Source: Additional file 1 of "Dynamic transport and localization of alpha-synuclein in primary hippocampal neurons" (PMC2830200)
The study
The authors express eGFP-tagged human alpha-synuclein, a protein of presynaptic terminals, and mutant versions of it in primary hippocampal neurons from embryonic day 18 rats. They ask which parts of the protein matter for its transport along neuronal processes and its localization at presynaptic terminals.

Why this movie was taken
It is an example of the live imaging of the full-length, non-mutant protein (label ASGFP: alpha-synuclein with eGFP at its C-terminus). Neurons were transfected at 7 days in vitro and imaged at 10 days, at 37°C, on an inverted fluorescence microscope (40×, 2 × 2 binning, 400 ms exposure). There is a single greyscale panel; bright signal is ASGFP, and the lines are processes of transfected neurons. The 100 frames are 1.7 s apart; the clock (min:sec:ms according to the authors) runs from 00:00:00 to 02:48:13, just under 3 min. Scale bar 100 µm. Arrows that appear during the movie were added by the authors.

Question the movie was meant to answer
How does the ASGFP signal in the neuronal processes behave over about 3 min, and does any of it change position?

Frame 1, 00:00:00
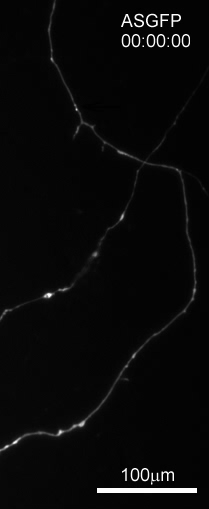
These are stretches of living hippocampal processes carrying ASGFP, and their thin, even calibre over more than 100 µm with short side twigs suggests axons; no cell body is in view, so I can't say which way the soma or the tip lies. Alpha-synuclein is a small, largely soluble protein made in the soma that also binds curved, acidic membranes, especially synaptic vesicles. It must travel the axon to reach presynaptic terminals. In other work most of it moves in slow transport, while a smaller share moves fast, probably with vesicles pulled along microtubules by kinesins or dynein; free protein also diffuses.

ASGFP now fills both crossing processes and their twigs with a continuous dim signal, as expected of a cytosolic pool. On top of this it is concentrated in discrete spots and swellings: small puncta just before a branch point, an elongated patch beyond it, and larger varicosities along both processes. The larger ones could be developing boutons with clustered vesicles, or simply thicker axon holding more soluble protein; without a synaptic marker or volume control, one frame can't separate these. Nor can it tell parked from travelling puncta. The next three minutes test that: cargo should shift along the process, while boutons should stay put.

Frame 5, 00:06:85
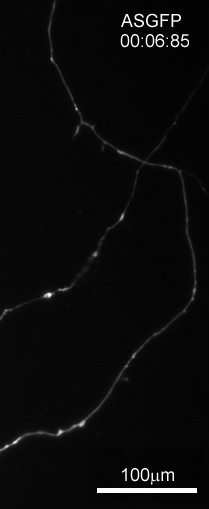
One small ASGFP cluster near the sharp bend is now moving along its axon, dimmer ones travel the opposite way, and the larger accumulations stay put. The bright cluster leaves the bend and runs toward the crossing, covering 7 to 8 µm in the first 3.5 s (just over 2 µm/s), then halts for the next 3.4 s. It stays compact, whereas free protein would spread and fade by diffusion, so some ASGFP is probably riding on a vesicle or other carrier pulled along microtubules. The speed fits fast axonal transport, and run-and-pause motion is typical of such cargo in other work.

A much dimmer spot approaches it from the crossing at roughly 5 µm/s and by the end lies just ahead of the halted cluster as a faint patch, so that patch is separate cargo rather than material splitting off. A second dim spot runs from beyond the sharp bend down the long axon, about 40 µm in 6.9 s. Axonal microtubules generally share one polarity, so opposite runs suggest both kinesin and dynein; without the soma in view, I can't say which is which.

The puncta before the branch point, the elongated patch and the large varicosities hold their positions, as boutons or thick axon would, though 7 s is too short to exclude slow movement or exchange.

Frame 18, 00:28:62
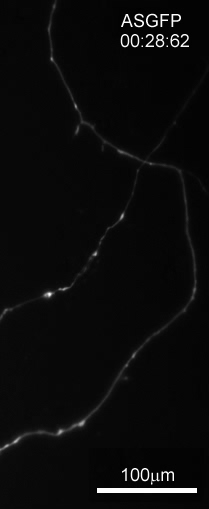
Transported ASGFP is again moving against a stationary background. The bright cluster that had halted resumes at about 8 s, creeps toward the crossing at 1 to 2 µm/s, and stops just on the bend side of it by about 23 s. It covers nearly 20 µm in the same direction as before, averaging about 1 µm/s including pauses, which is still in the fast-transport range and favours a carrier with a persistent motor bias over random drift.

The dim carrier coming the other way meets this cluster near 8 to 10 s and reappears on its far side. It then rounds the sharp bend and runs some 90 µm down the long axon at nearly 5 µm/s. The two apparently pass in one thin axon, as is possible on separate microtubules.

The puncta before the branch point are not wholly fixed, because the brightest shifts 2 to 3 µm away from the branch between about 10 and 13 s, then stops. This is probably a short motor-driven hop, in the same sense along the axon as the bright cluster's run.

The large varicosities keep their positions, consistent with boutons or thicker axon. Their fading is shared by the axon between them, which also blurs, so it reflects loss of focus rather than export.

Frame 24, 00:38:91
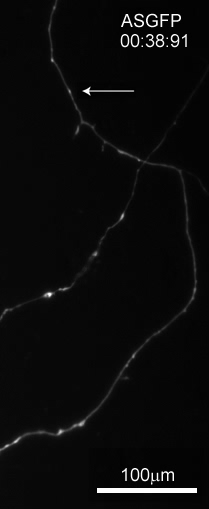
Two bright ASGFP carriers are now travelling the same way along one axon, and a parked cluster proves to be mobile. The bright punctum on the far side of the branch point, the one that hopped earlier, stays put until about 33.7 s, then runs away from the branch. It covers about 16 µm in 5 s, starting slowly and reaching nearly 4 µm/s while remaining compact, so diffusion is an unlikely explanation and microtubule motor transport a likely one. A fainter spot remains near its starting point, perhaps cargo or soluble protein left behind.

Meanwhile the cluster by the crossing moves through it toward the branch, about 10 µm in 3.4 s, then slows. It keeps to its own axon, as cargo on that axon's microtubules should.

Moving away from the branch on this side continues the bend-to-crossing direction, so both clusters probably use the same class of motor, though which one remains unknown. Dim carriers still run the other way on the long axon below the sharp bend, and the large varicosities hold still.

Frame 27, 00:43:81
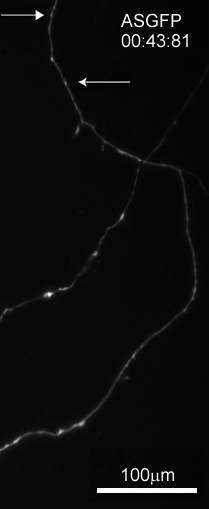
A new ASGFP carrier now probably enters from the far end of the visible axon, so the stretch beyond the branch also has traffic both ways. The cluster beyond the branch point continues away from the branch, covering about 9 µm in 4.9 s. It stays compact and advances in nearly equal steps of about 3 µm per frame, or 1.8 to 2.1 µm/s, slower and steadier than its earlier burst. That fits continuous motor-driven transport on a microtubule.

The entering spot is fainter and moves the opposite way, toward the branch, covering roughly 11 µm in 3.3 s. It is dim and near the frame edge, so this track is less certain. It heads the same way along the axon as the dim carriers seen lower down, at a comparable few micrometres per second, so it may use the same class of motor as they do and the opposite class to the bright cluster.

The cluster that passed the crossing is now parked just beyond it, another pause, while the large varicosities remain fixed.

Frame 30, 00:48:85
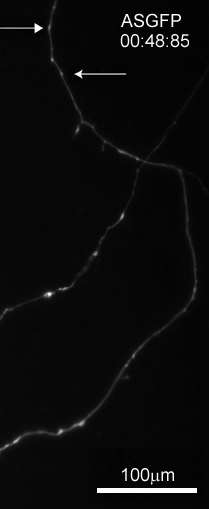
The same axon is carrying ASGFP cargo in both directions, and the incoming track I called uncertain is now better supported. The fainter spot keeps coming toward the branch for about 12 µm in 5 s, at roughly 3 µm/s before slowing, and stays compact. The outgoing cluster advances about 10 µm away from the branch: it runs nearly 5 µm, almost stops for one frame, then runs again at about 2.5 µm/s. That stop-and-go shows its earlier steady pace was not fixed; the motors may briefly detach or meet an obstacle, or opposing motors may compete.

The cargoes are converging but remain tens of micrometres apart, with a stationary punctum between them. Just past the crossing, the parked cluster stays put at first, then shifts 2 to 3 µm toward the branch, probably restarting its run after a pause. The large varicosities do not move, so transport still involves only a few small clusters.

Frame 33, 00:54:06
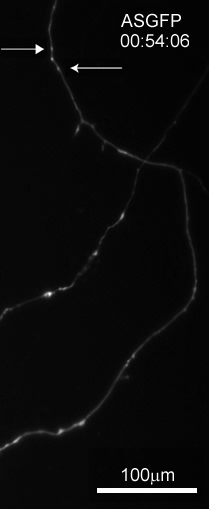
Three ASGFP carriers are moving along one axon at clearly different speeds, and each changes pace independently, so what they share is the track rather than a common drift. The incoming spot barely advances at first, then covers 9 to 10 µm in each of the next two frames, over 5 µm/s. That is far too directed for diffusion. It is also faster than vesicle cargoes reported elsewhere, about 1 to 2.5 µm/s (PMC5132087), so either this cargo is unusually fast or the scale bar overstates distances; comparisons between carriers don't depend on it. The outgoing cluster nearly stops, then speeds up to almost 2 µm/s, advancing about 6 µm in all.

These opposing cargoes are now about 20 µm apart, on either side of the punctum at the axon's bend, which has not moved.

The cluster just past the crossing has indeed restarted, running about 14 µm toward the branch to reach the elongated patch. That patch could be a pool of vesicles that captures it or simply a stretch it passes through; the two signals now overlap, so I can't tell.

The second process has traffic too: a very dim spot ends a run of about 30 µm in 15 s at its largest varicosity, where it can no longer be separated. The large varicosities remain fixed.

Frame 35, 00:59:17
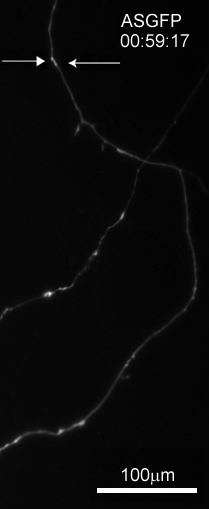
Two ASGFP carriers moving in opposite directions have now met, or nearly met, beside the stationary punctum at the axon's bend. The incoming one first runs about 6 µm at roughly 3.5 µm/s, then reaches the punctum and can no longer be separated from it. The outgoing cluster moves about 2 µm at just over 1 µm/s, then a little farther in the next frame; the clock jumps there by twice the usual interval, which may be a labelling slip, so I give no rate for that step. A short continuous bright stretch now joins it to the bend.

In such a thin axon the cargoes could pass on separate microtubules, stall against each other, or be held by the punctum's contents. Overlapping signal at this resolution doesn't show that they have fused; whether one or both emerge on the far side will be informative.

At the elongated patch, the brightest part shifts 2 to 3 µm to the branch-side end. The cluster that arrived there is probably creeping through rather than being captured, though its signal still overlaps the patch. The large varicosities remain fixed.

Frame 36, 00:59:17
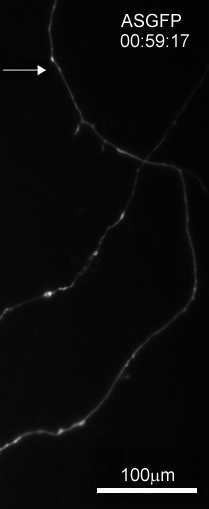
The two carriers that met at the axon's bend are separating again, and ASGFP has redistributed between them. The short bright stretch beside the stationary punctum has broken up: the bend itself is now brighter and more compact, while a fainter spot lies on its branch side, about 5 µm closer to the branch than the outgoing cluster was.

The simplest reading is that the opposing cargoes passed each other, with the dim incoming one emerging toward the branch and the brighter outgoing one now overlapping the punctum. That would argue against fusion or lasting capture, and such passing is possible if they use separate microtubules. A reversal by part of the outgoing cluster, with the incoming one held at the bend, would look much the same. Continued movement on each side would favour passing.

The clock repeats although the signal has changed, so one label is wrong. Taken over both frames since 55.73 s, the dim spot has moved about 17 µm, nearly 5 µm/s, which is the pace of the incoming carrier's earlier bursts and again fits passing. The elongated patch and the large varicosities have not moved.

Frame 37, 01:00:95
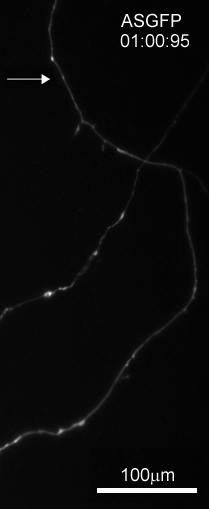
The dim ASGFP carrier that emerged from the bend keeps running toward the branch, which strengthens the view that the two opposing cargoes passed each other. It advances 9 to 10 µm in one 1.7 s frame interval, over 5 µm/s, and stays compact. Its direction, faintness and speed match the incoming spot's earlier bursts, whereas the outgoing cluster never exceeded about 4 µm/s. The incoming carrier therefore probably crossed the punctum with little delay, on a microtubule not blocked by the other cargo. A reversed piece of the outgoing cluster is still possible but less likely.

The bend keeps its bright, compact signal and nothing yet appears on its far side. The outgoing cluster is probably paused there, overlapping the resident punctum, so its half of the passing remains unproven. The elongated patch and the large varicosities stay in place.

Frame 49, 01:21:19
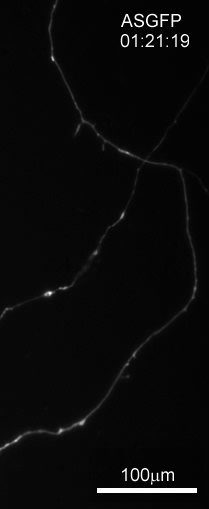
The carrier that left the bend makes a long, directed run to the branch and beyond it. It covers about 20 µm in each of two successive 3.4 s steps, roughly 6 µm/s, drops to about 2.5 µm/s around the branch point near 70 s, then speeds up again along the main axon. Such persistence fits processive microtubule transport. It looks brighter mid-run, so faintness was a poor clue to its identity; speed and direction are better ones.

From about 68 s a second cluster leaves the branch-side end of the elongated patch toward the branch, at about 2 µm/s. This supports my view that the cluster arriving there was passing through, though a piece of the patch itself could have set off instead.

The two are within 12 µm of each other near 74 s, overlap for one frame at 76 s, and separate in the next. One goes on toward the crossing at 5 to 6 µm/s and reaches the patch's crossing-side edge by 81 s; the other stops between the twigs. Each leaves in its original direction, and the fast one at its original pace, so they almost certainly passed.

Farther down the axon, two dim carriers run past the side twig toward the large varicosities at 4 to 6 µm/s, and one probably reappears beyond the first of them. The bend stays bright with nothing emerging beyond it, so the outgoing cluster is probably still parked, and the large varicosities remain fixed.

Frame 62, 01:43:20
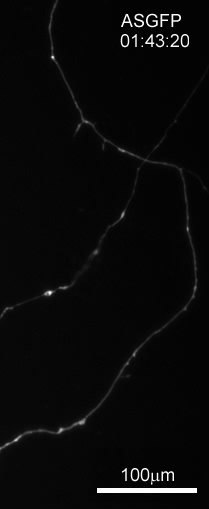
One ASGFP carrier now makes a sustained, long-range run, and a second moves slowly the opposite way along the same axon. The fast one leaves the crossing-side edge of the elongated patch, goes through the crossing, around the sharp bend and on down the axon, covering about 115 µm in 22 s. It averages 6 to 6.5 µm/s for the first 10 s and then 4 to 5 µm/s, staying compact, as expected of cargo under processive microtubule motors.

The spot between the twigs meanwhile creeps about 18 µm, ending just short of the branch point, under 1 µm/s overall. Both keep the directions and roughly the relative speeds they had when they met near 76 s, as expected if they passed. Direction alone doesn't set the pace, however: from about 87 s a dim spot enters from the far end of the axon, heading the same way as the fast carrier, but covers only about 10 µm in 16 s. Different motors, motor numbers or cargo could explain such differences.

The patch persists after the fast carrier leaves, so it holds its own ASGFP pool. The punctum at the other bend, beyond the branch, stays bright; a small spot shows briefly on its branch side near 96 s, but nothing emerges on the far side. The large varicosities remain fixed.

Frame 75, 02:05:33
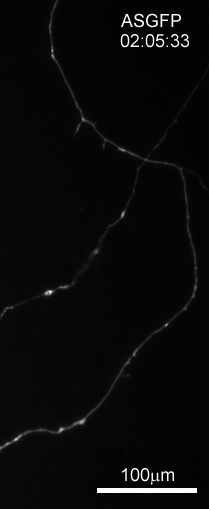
The fast ASGFP carrier continues down the same axon for another 108 µm or so in 22 s. It speeds up from about 4 to nearly 6 µm/s, so its earlier slowing was not the end of the run. It has now covered over 200 µm with no resolved stop. Single motors in vitro usually detach after one to several micrometres, about 5.6 µm even for the unusually processive kinesin-3 KIF1A (PMC7939386), so a team of motors probably keeps it on successive microtubules. It stays compact and passes the small puncta around the curve without stopping. They remain in place, probably as local ASGFP pools rather than obstacles.

At the bend beyond the branch, the parked punctum lengthens and by about 110 s looks double, the two parts reaching some 5 µm apart, with the new part farther from the branch. The outgoing cluster is probably separating slowly from the resident signal, which supports passing, though a split of the resident pool would look similar. The dim spot coming the other way advances another 15 µm toward this bend, then parks from about 118 s.

The slow carrier creeps the last few micrometres to the branch point and pauses there, while the large varicosities remain fixed.

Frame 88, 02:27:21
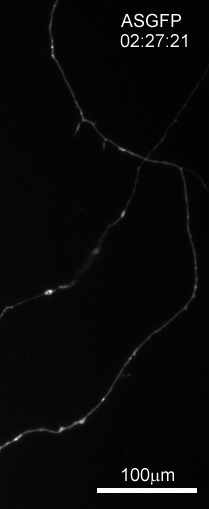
The fast ASGFP carrier is still running but losing pace. It covers about 100 µm in 22 s, falling unevenly from roughly 6 to under 3 µm/s, and at the end is still some 30 µm short of the large varicosities. The slowing therefore begins in plain axon rather than on arrival; fewer engaged motors, crowding or opposing motors could each cause it. It remains compact through the small swellings beside the side twig, neither captured nor visibly dispersed. After it passes, the second of these swellings appears 4 to 5 µm back along the axon, perhaps a local hop or material exchanged in passing, so such pools need not be permanently fixed.

At the bend beyond the branch, the doubled signal resolves into two puncta 8 to 9 µm apart, the farther one moving away from the branch. This supports the view that the outgoing cluster was parked there and is leaving the resident pool. A second fast carrier now comes the other way: it enters from the axon's far end near 139 s, runs about 36 µm in 8 s (over 4 µm/s), and ends some 6 µm short of the outgoing cluster.

Signal also shifts about 5 µm past the branch point, so the slow carrier has probably restarted. The large varicosities hold still.

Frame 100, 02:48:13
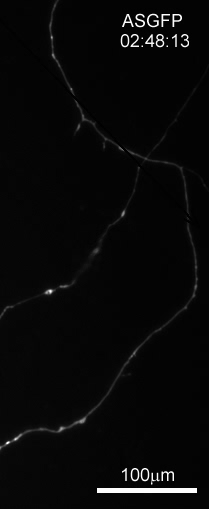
The fast ASGFP carrier recovers speed and crosses the large varicosities without being captured. It covers about 110 µm in 21 s, at 5 to 6 µm/s, dropping to roughly 4.5 µm/s at the end. Each varicosity brightens as it arrives and returns to its earlier level once it leaves, so this is overlap rather than lasting delivery. The earlier slowing was therefore temporary and didn't herald a stop. If these varicosities are boutons, presumably at least one microtubule track runs through them.

The second fast carrier, near the far bend, crosses both the outgoing cluster and the resident punctum within about 5 s and runs on toward the branch at 4 to 5 µm/s. Near 163 s it meets the slow carrier coming the other way, and by the end it has slowed close to the branch point. Opposing cargoes thus pass twice more on this axon. The slow carrier ends some 30 µm beyond the branch point, most of that run at just under 2 µm/s after about 157 s. As the fast carrier goes by, the outgoing cluster advances about 12 µm more and parks again roughly 20 µm beyond the bend, leaving a resident punctum behind.

Over three minutes, ASGFP thus behaves as largely stationary pools plus a small set of motor-driven clusters moving both ways. The movie doesn't show whether any cargo unloads, or exclude slow exchange with the soluble protein.

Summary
Alpha-synuclein must travel from the soma to presynaptic terminals. In these thin, probably axonal processes, ASGFP forms a continuous dim pool, stationary swellings and puncta, and compact clusters that run and pause as motor-driven cargo would. Traffic on the main process goes both ways from the first seconds. One bright cluster leaves the sharp bend, crosses the crossing and creeps on past the branch; another leaves the branch region at 34 s. Both move in the same direction, usually at 1 to 4 µm/s, with long stops. Dim carriers run the opposite way at roughly 4 to 6 µm/s, and a brighter one enters from the far end near 41 s. It meets the outgoing cluster at the far bend near 59 s and the slower one near 76 s, and very probably passes both. From 81 to 168 s it runs over 400 µm at about 5 µm/s, through the large varicosities without visible capture. Another fast carrier enters near 139 s and passes the same two slow clusters. The large varicosities never move apart from a shared drift of the field of 3 to 4 µm. Opposite runs suggest both kinesin and dynein, but neither the soma nor the motors are visible.

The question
Yes: some ASGFP changes position, although most doesn't. The movie answers this clearly for discrete clusters. At 43.81 s, two lie on either side of the far bend; in the frame marked 59.17 s, they have converged there; at 103.20 s, the fast carrier is well past the sharp bend; and at 168.13 s, it is beyond most of the large varicosities, which haven't moved. Movement goes both ways, with pauses. The second process is nearly static, with one very dim run toward its largest varicosity. The answer is partial for the rest: identity through the meetings is inferred from direction and pace, and slow movement or exchange within the dim pool and swellings can't be seen. Nor does the movie show whether the swellings are presynaptic, or which parts of the protein matter.

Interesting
First, all clear runs at a sustained 4 to 6 µm/s head from the far end toward the large varicosities, while those going the other way usually make 1 to 4 µm/s. One dim spot heading the fast way stayed under about 2 µm/s, so direction is not the whole explanation; motor type, motor number or cargo could matter. I'm moderately sure of the difference in this axon. Absolute speeds are less sure: other vesicle cargoes average about 1 to 1.4 µm/s (PMC5132087) and synuclein particles in sensory neurons about 0.7 µm/s (PMC5703968), so the scale bar may overstate distance. Kymographs from many axons of known polarity, with a checked scale and motor inhibition, would test it.

Second, the fast carrier crossed varicosities without leaving lasting extra signal. Capture may be selective, or delivery too small to see. I'm fairly sure there was no large delivery. Imaging with a synaptic vesicle marker, and photobleaching varicosities to watch refilling, would help.

Third, a travelling cluster probably parked for nearly a minute beside a resident punctum, which outlasted its departure. Such puncta might be temporary docking sites, or the overlap could be chance; my confidence is low. Photoactivating single clusters would follow their identity and reveal any exchange.

